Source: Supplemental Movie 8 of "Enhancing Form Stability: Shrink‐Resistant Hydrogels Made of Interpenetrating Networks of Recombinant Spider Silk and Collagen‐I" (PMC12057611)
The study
The authors make hydrogels from a recombinant spider silk protein carrying a cell-binding RGD tag, eADF4(C16)-RGD, mixed with rat tail collagen-I. They embed fibroblasts, mouse muscle precursor cells or heart muscle cells derived from human induced pluripotent stem cells (hiPSC-cardiomyocytes), and test how gels and cells behave.

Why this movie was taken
The text cites Movies 5 to 8 together for cardiac constructs kept in long culture; the matching figure shows days 28, 56 and 98. These are free-floating 25 µl gel drops with 25 million hiPSC-cardiomyocytes per ml in 10 mg/ml silk and 1.6 mg/ml collagen-I, without external stimulation. The file has no description beyond its number, so the exact day is unsure; a late time point is likely. Single greyscale transmitted-light panel with no fluorescent marker; the figure uses darkfield images, but these frames look like a closer brightfield view. The printed clock runs from 0.00 to 9.51 s. No scale is given.

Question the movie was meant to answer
Does the construct show any movement at this stage of culture, and if so, where and in what temporal pattern?

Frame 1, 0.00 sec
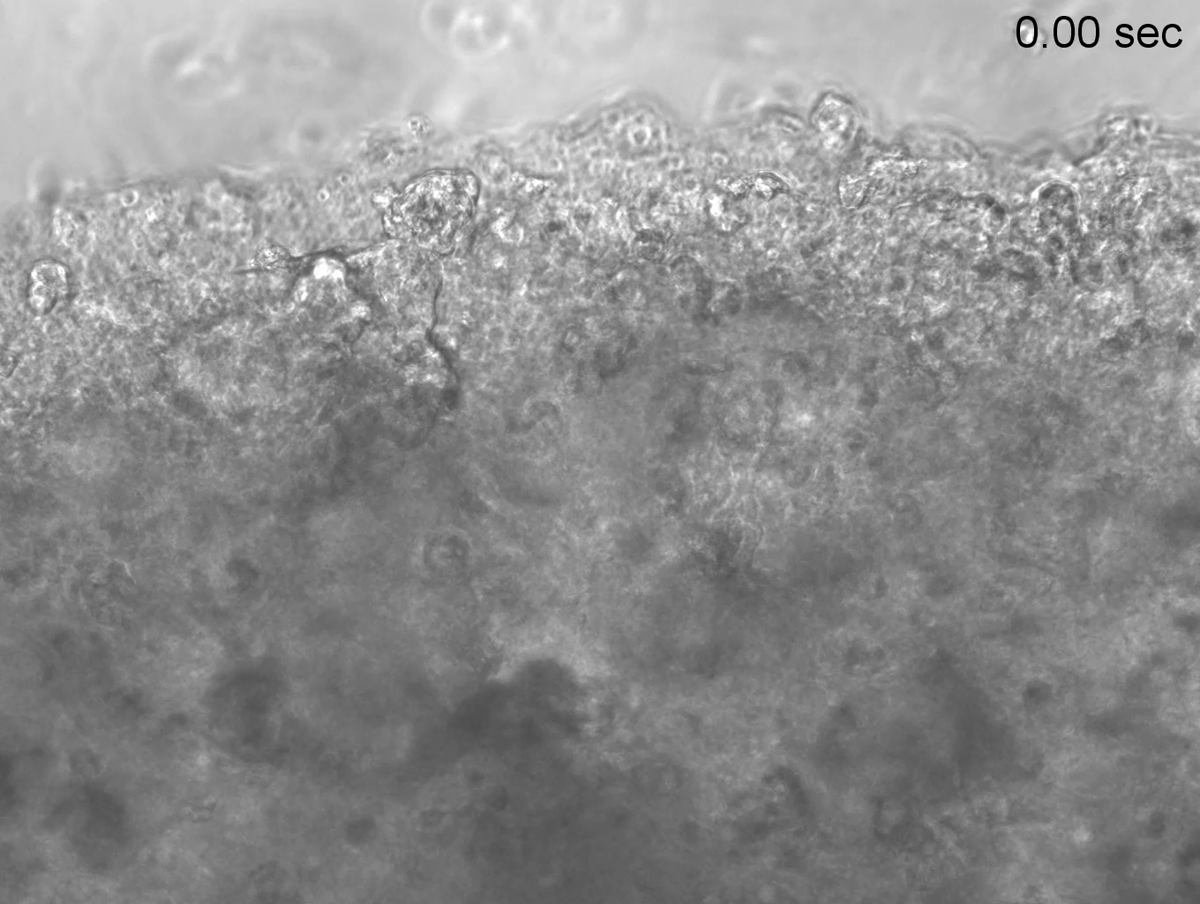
The construct is a free-floating drop of spider silk protein and collagen-I packed with hiPSC-cardiomyocytes, seen here at its edge against the medium. In such cells, spontaneous depolarization opens L-type calcium channels, the sarcoplasmic reticulum releases more calcium, and sarcomeres shorten; calcium reuptake then relaxes them. Integrins, gripping RGD on the silk and native sites on collagen, can pass that force to the matrix, whose elasticity helps restore length. Where gap junctions join cells, beats spread and synchronize; isolated clusters would keep their own rhythms. With no external pacing, any rhythmic movement must come from the cells' own automaticity, so the movie tests whether excitation, contraction and coupling survive long culture.

At this instant the gel holds a coherent border, with rounded cells or small clusters bulging from its surface and a larger cluster just inside it. Beside that cluster, dark, thin strands run along and into the gel, probably cell processes or matrix drawn into tension, though folds or cracks in the gel would look similar. Deeper in, thick, scattering material hides individual cells, and the dark patches may be dense aggregates. One still frame cannot show whether anything beats, or even which cells are cardiomyocytes.

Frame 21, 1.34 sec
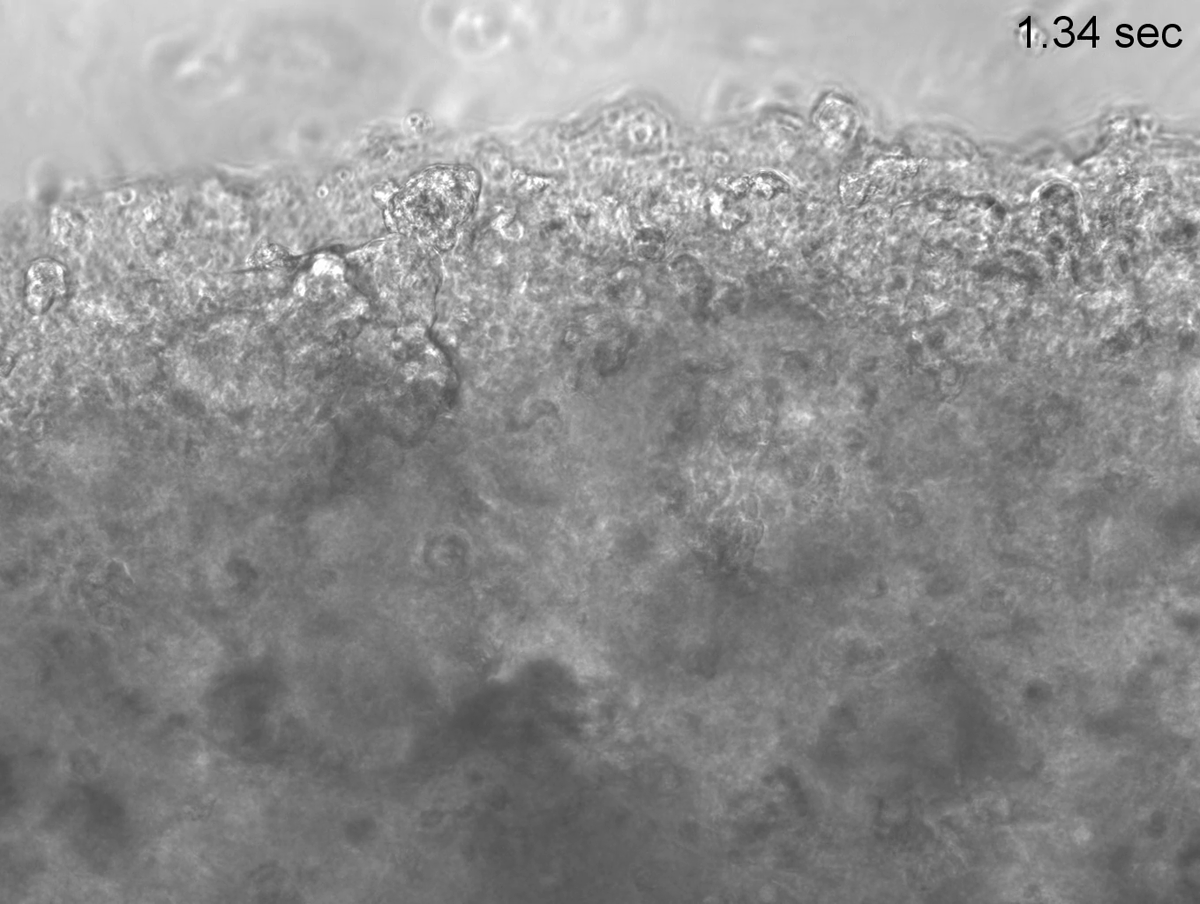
The rim only settles during this interval; no cardiomyocyte in view fires a beat. The cluster just inside the border and the bright cells beside it creep outward, quickest at the start and ever more slowly, with most of the movement over by about 0.6 s. The strand arches slightly more, the fold below it stands out a little better, and the lone rounded cell eases away from the cluster along the rim. The movement runs one way with no reversal, so it is not repeated twitching. The border farther along and the deep aggregates hold almost still, which argues against drift of the whole drop.

A one-way, slowing return like this would fit the tail of a contraction that ended just before recording began, with the last crossbridges releasing while the silk-collagen gel recovers viscously. A slow gel movement unrelated to beating remains possible, because no contraction has been seen yet. The quiet that follows cannot tell resting myocytes that will fire again from cells that cannot contract or are cut off from a pacemaker.

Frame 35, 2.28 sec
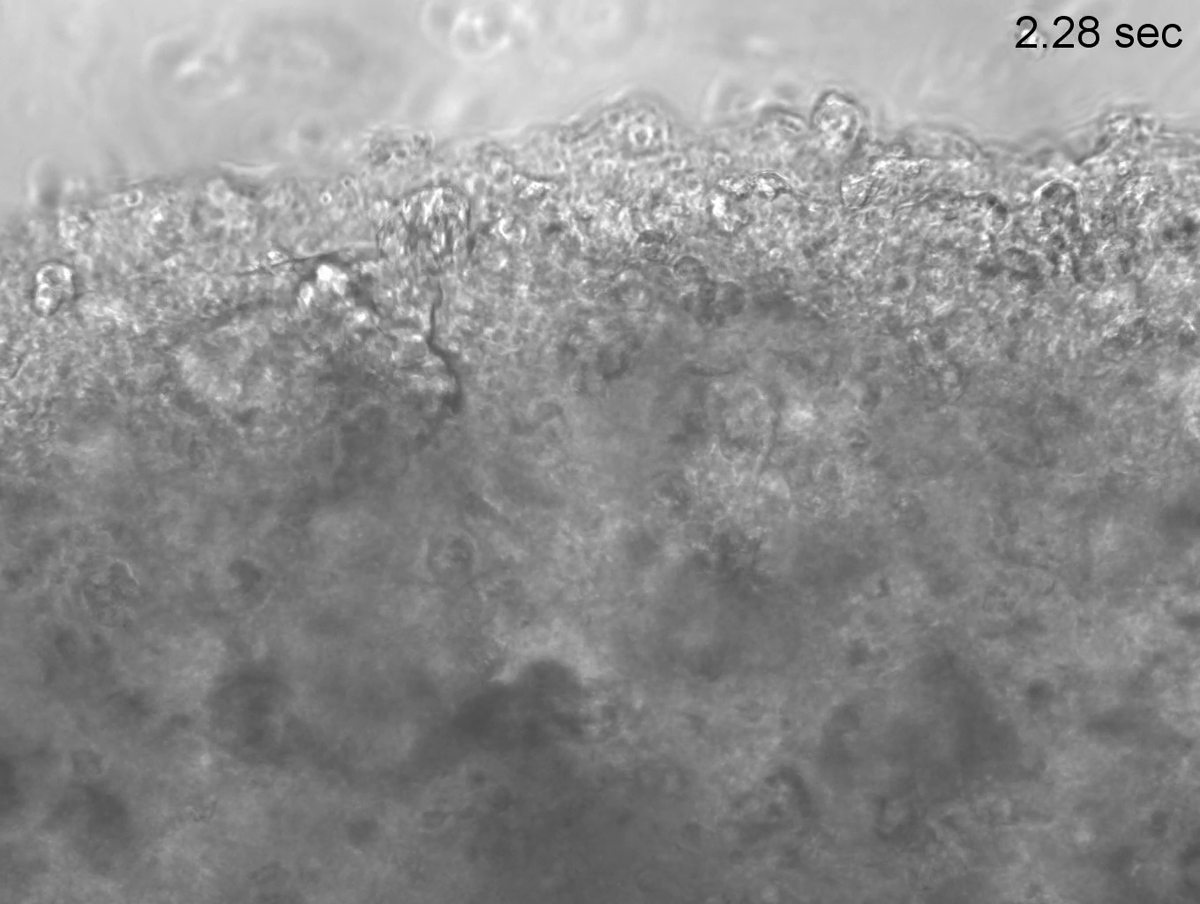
Cardiomyocytes in or beneath this part of the rim fire a beat near the end of the interval, after a quiet phase. From 1.34 to 1.94 s the rim cells and strands hold almost still. By 2.14 s the cluster inside the border smears at right angles to the rim, so it is moving fast. By 2.28 s it sits deeper in the gel, having covered over half of a large inward step while still smeared; the lone rounded cell farther along the border has shifted toward it and the fold below has faded.

This sudden onset after rest fits a calcium-triggered twitch better than slow creep. The far rim and deep aggregates have started to shift too, but by only about a sixth as much as the cluster or less, so the deformation is centred on this part of the rim. The cluster and the cells along the border to one side of it approach each other, suggesting a contractile source in the gel between or below them, with the matrix passing its pull to the cluster. The cluster could also be contracting itself.

The long hold before onset supports reading the opening creep as a return to rest.

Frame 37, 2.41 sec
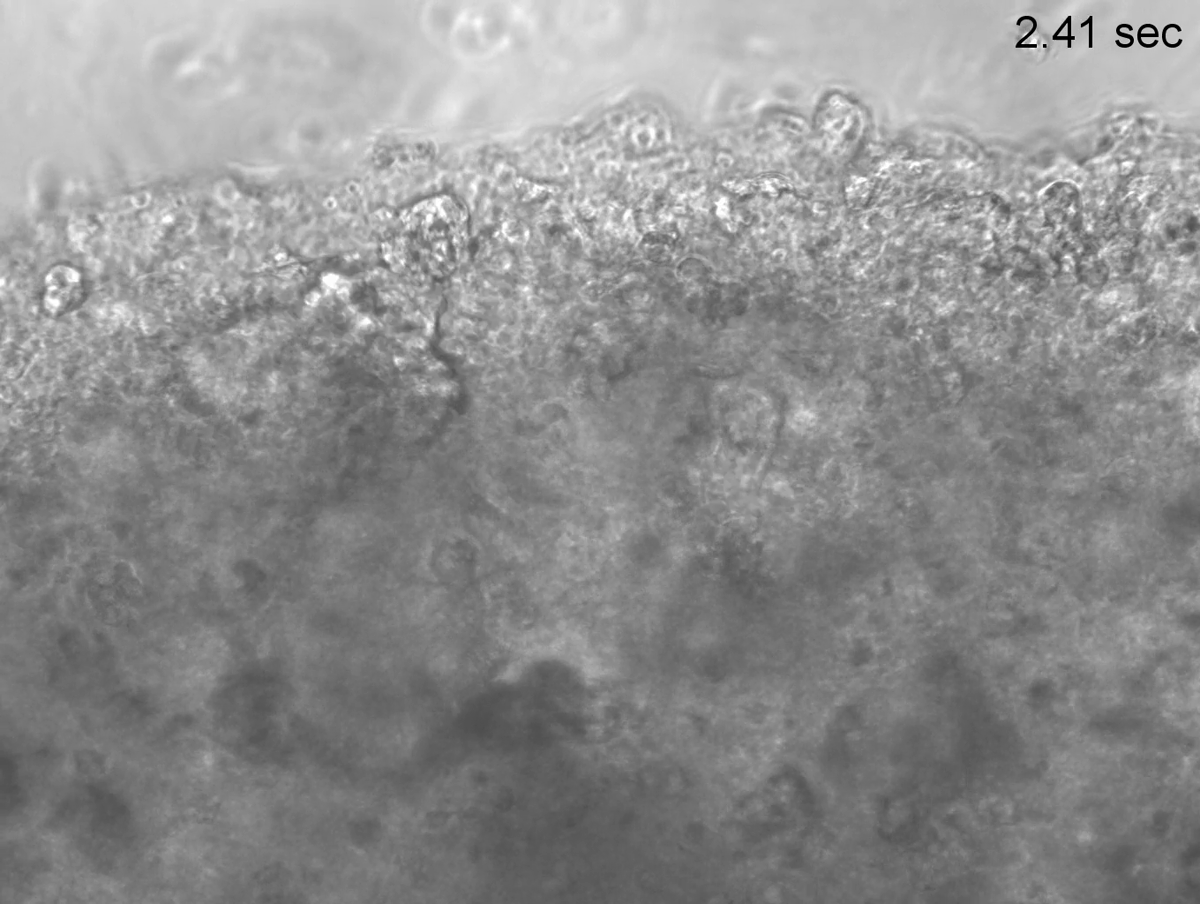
The cardiomyocytes pulling on this rim keep shortening toward the peak of their twitch, and nothing has yet recoiled. The cluster inside the border and the bright cells beside it edge deeper; the cluster has covered roughly 85% of its inward travel and its granules begin to sharpen by 2.41 s, so it is slowing. Calcium reuptake has probably started while crossbridges still hold tension.

The lone rounded cell keeps sliding along the rim toward the cluster without slowing, which fits force reaching it late through viscoelastic matrix, or later-activated cells tugging nearby. Shortening has so far lasted about a third of a second.

Cells beyond the cluster and the deep aggregates shift in the same direction as the lone cell, which for the cells on the far side means away from the cluster. A pull centred on the cluster would move them the other way, so the whole drop probably slides or is drawn sideways as it beats. On top of that shared shift, the lone cell, the cluster and the bright cells still close in on one another, which keeps a local source beneath the cluster likely.

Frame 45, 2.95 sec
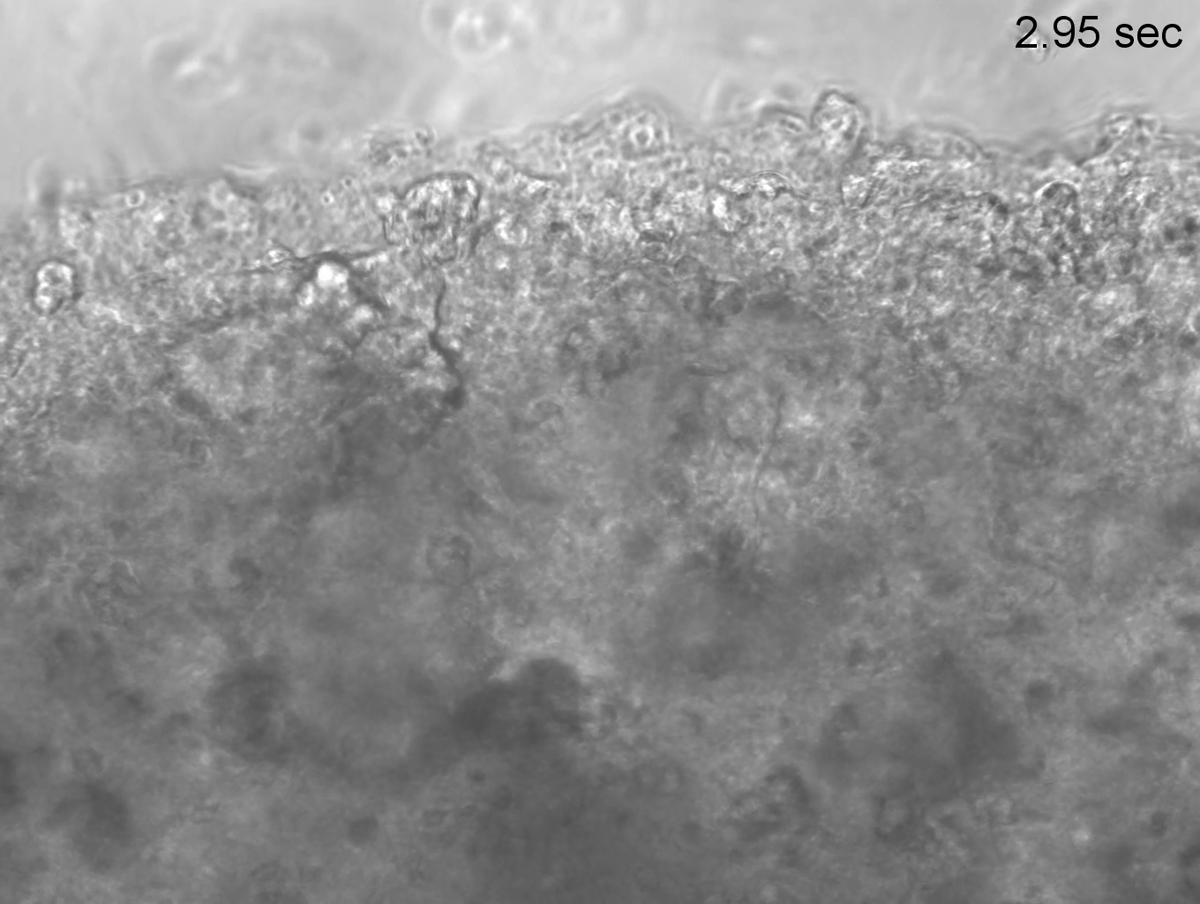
The cardiomyocytes carry their shortening to a brief rounded peak and then let go, so the construct is now relaxing. From 2.41 s the cluster and bright cells finish their inward travel while the lone rounded cell slides through nearly the last third of its path; both stop near 2.61 s. The deformation stays above nine-tenths of its maximum for only about a quarter of a second, so this is a turning point and not a long plateau. Crossbridge force is probably just balancing the gel's elastic pull as calcium falls.

Recoil begins around 2.7 s. By 2.88 s the cluster is smeared outward and the lone cell is sliding back away from it; by 2.95 s each has made roughly two-thirds of its return and the strand is arched and thick again. Calcium reuptake probably frees the crossbridges, and elastic energy in the silk-collagen gel pulls the cells back.

The far rim and deep aggregates, displaced at the peak by about a fifth to a quarter of the cluster's travel, return together with the rim, so a broad part of the drop takes part. The cluster still looks blurred, so relaxation is incomplete.

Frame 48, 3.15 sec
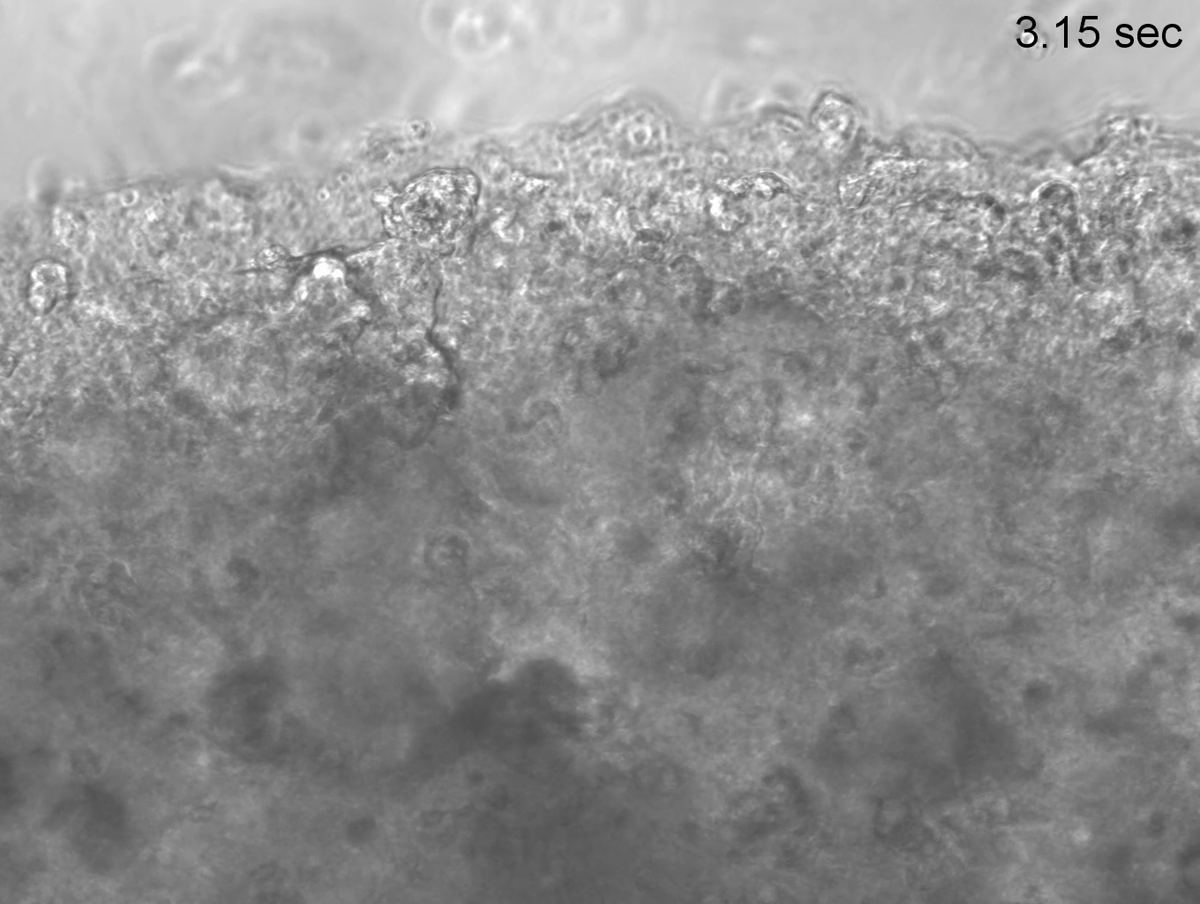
The cardiomyocytes finish most of their relaxation, and the gel settles toward its resting shape. Relaxation was indeed incomplete at 2.95 s: the cluster, still smeared then, moves farther outward and sharpens, so its individual bright granules become distinct. The lone rounded cell and the small cell at the end of the strand slide farther back along the rim. Most of this happens by 3.08 s, and movement from then to 3.15 s is slight. About a tenth of the displacement still remains at the cluster and the lone cell.

A fast recoil followed by a slowing tail probably reflects the last crossbridges detaching as calcium is cleared, together with viscous drag as the silk-collagen network recovers; the movie cannot separate the two. Cells farther along the border and the deep aggregates also complete their return, supporting the idea that the beat moves a wide region. The fast part of the beat, from onset through main recoil, lasts about one second, and no new contraction has begun.

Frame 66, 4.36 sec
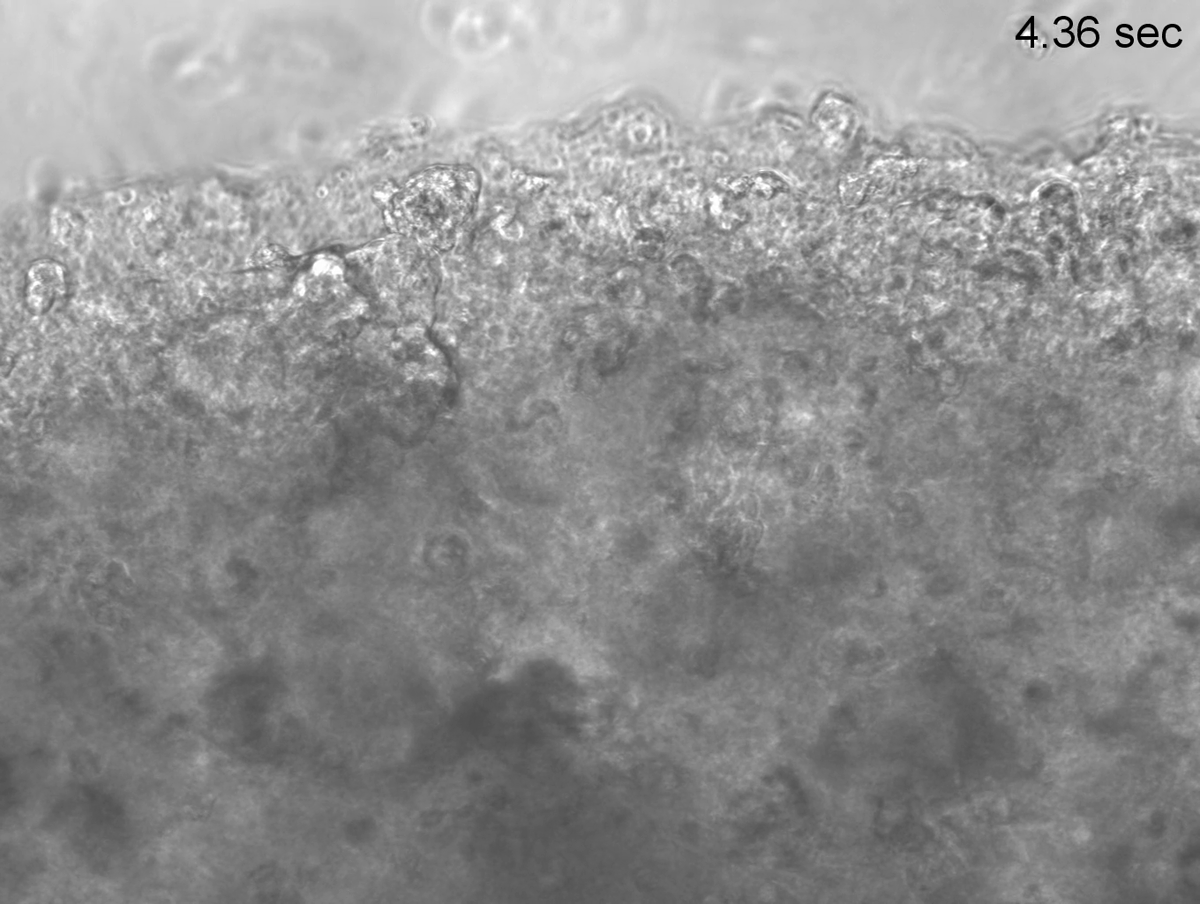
The cardiomyocytes stay in diastole: no new twitch appears for about 1.2 s after the last recoil. The cluster inside the border remains sharp and the strand stays arched throughout, and a beat lasting near a second could not have gone unseen. Only a slow outward creep of the cluster, with the lone rounded cell easing farther back along the rim, separates the end shape from 3.15 s. The creep slows steadily over about a second, which probably reflects viscous recovery of the silk-collagen gel more than crossbridges, since cardiac calcium is normally cleared sooner.

Electrically, this pause is probably when pacemaking cells drift back toward threshold. In pacemaker-like hiPSC-cardiomyocytes the funny current contributes (PMC8245366), and sodium-calcium exchange driven by calcium release is implicated in stem-cell-derived ventricular myocytes (PMC6042741), but voltage is invisible here.

This creep repeats the opening movement in direction, size and slowing, so that movement was probably the end of an earlier beat. About 2.3 s have now passed since the onset near 2.1 s without another beat.

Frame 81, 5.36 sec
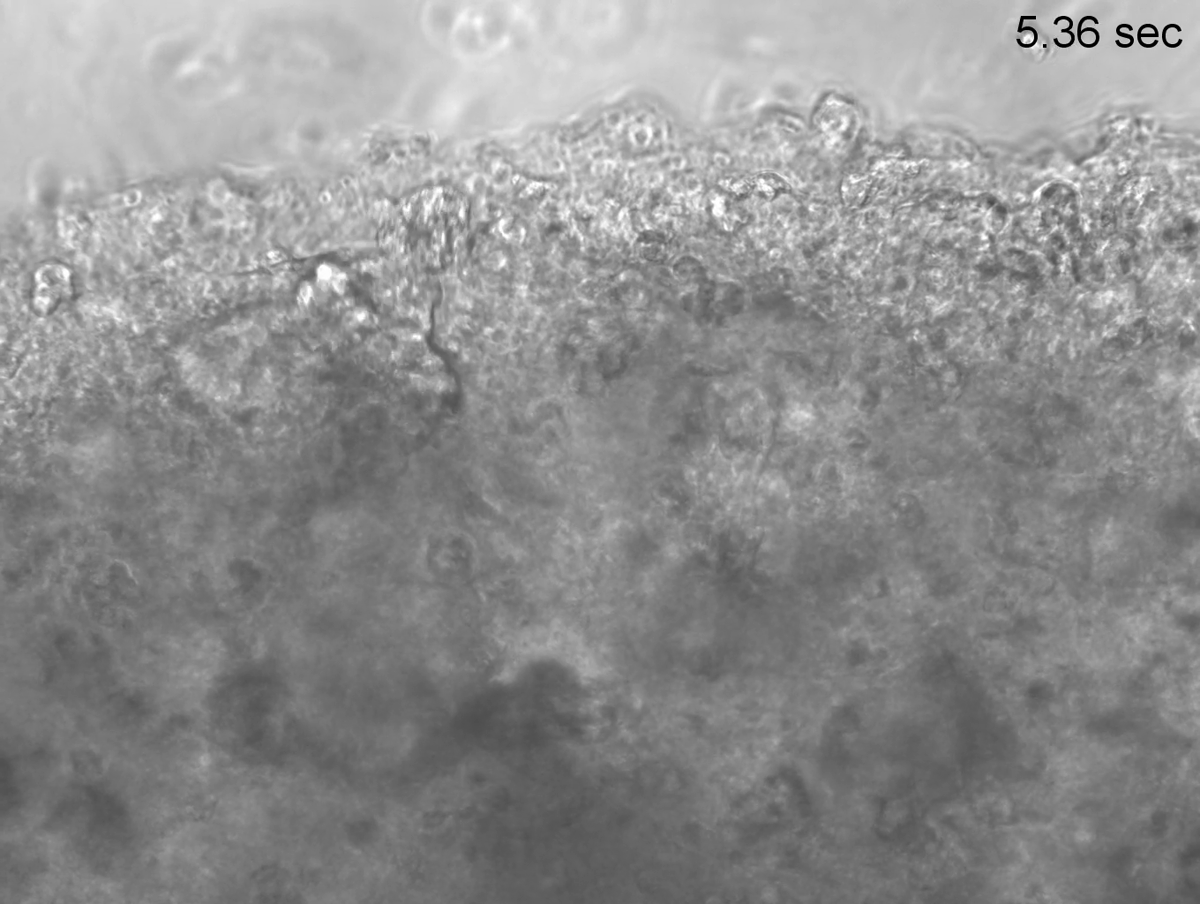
The cardiomyocytes fire again after a long diastole. Cluster, strand and lone rounded cell stay at rest through 5.03 s; by 5.23 s the cluster is smeared at right angles to the rim and the fold below it is fading, while the lone cell has barely moved. By 5.36 s the cluster, still smeared, lies deeper, the strand has flattened, and the lone cell has slid toward it.

The repeated order, cluster first and lone cell later, suggests a reproducible source and force path, though matrix lag and delayed activation remain indistinguishable. Cells farther along the rim and the deep aggregates again shift slightly in the lone cell's direction and also later than the cluster, so the delay belongs to the sideways movement of the whole region, not to the lone cell alone.

This onset follows the last by roughly 3.1 s, or about 20 beats per minute. If the opening creep was the end of an earlier beat, the interval before was of similar length, but one measured interval cannot establish a rhythm.

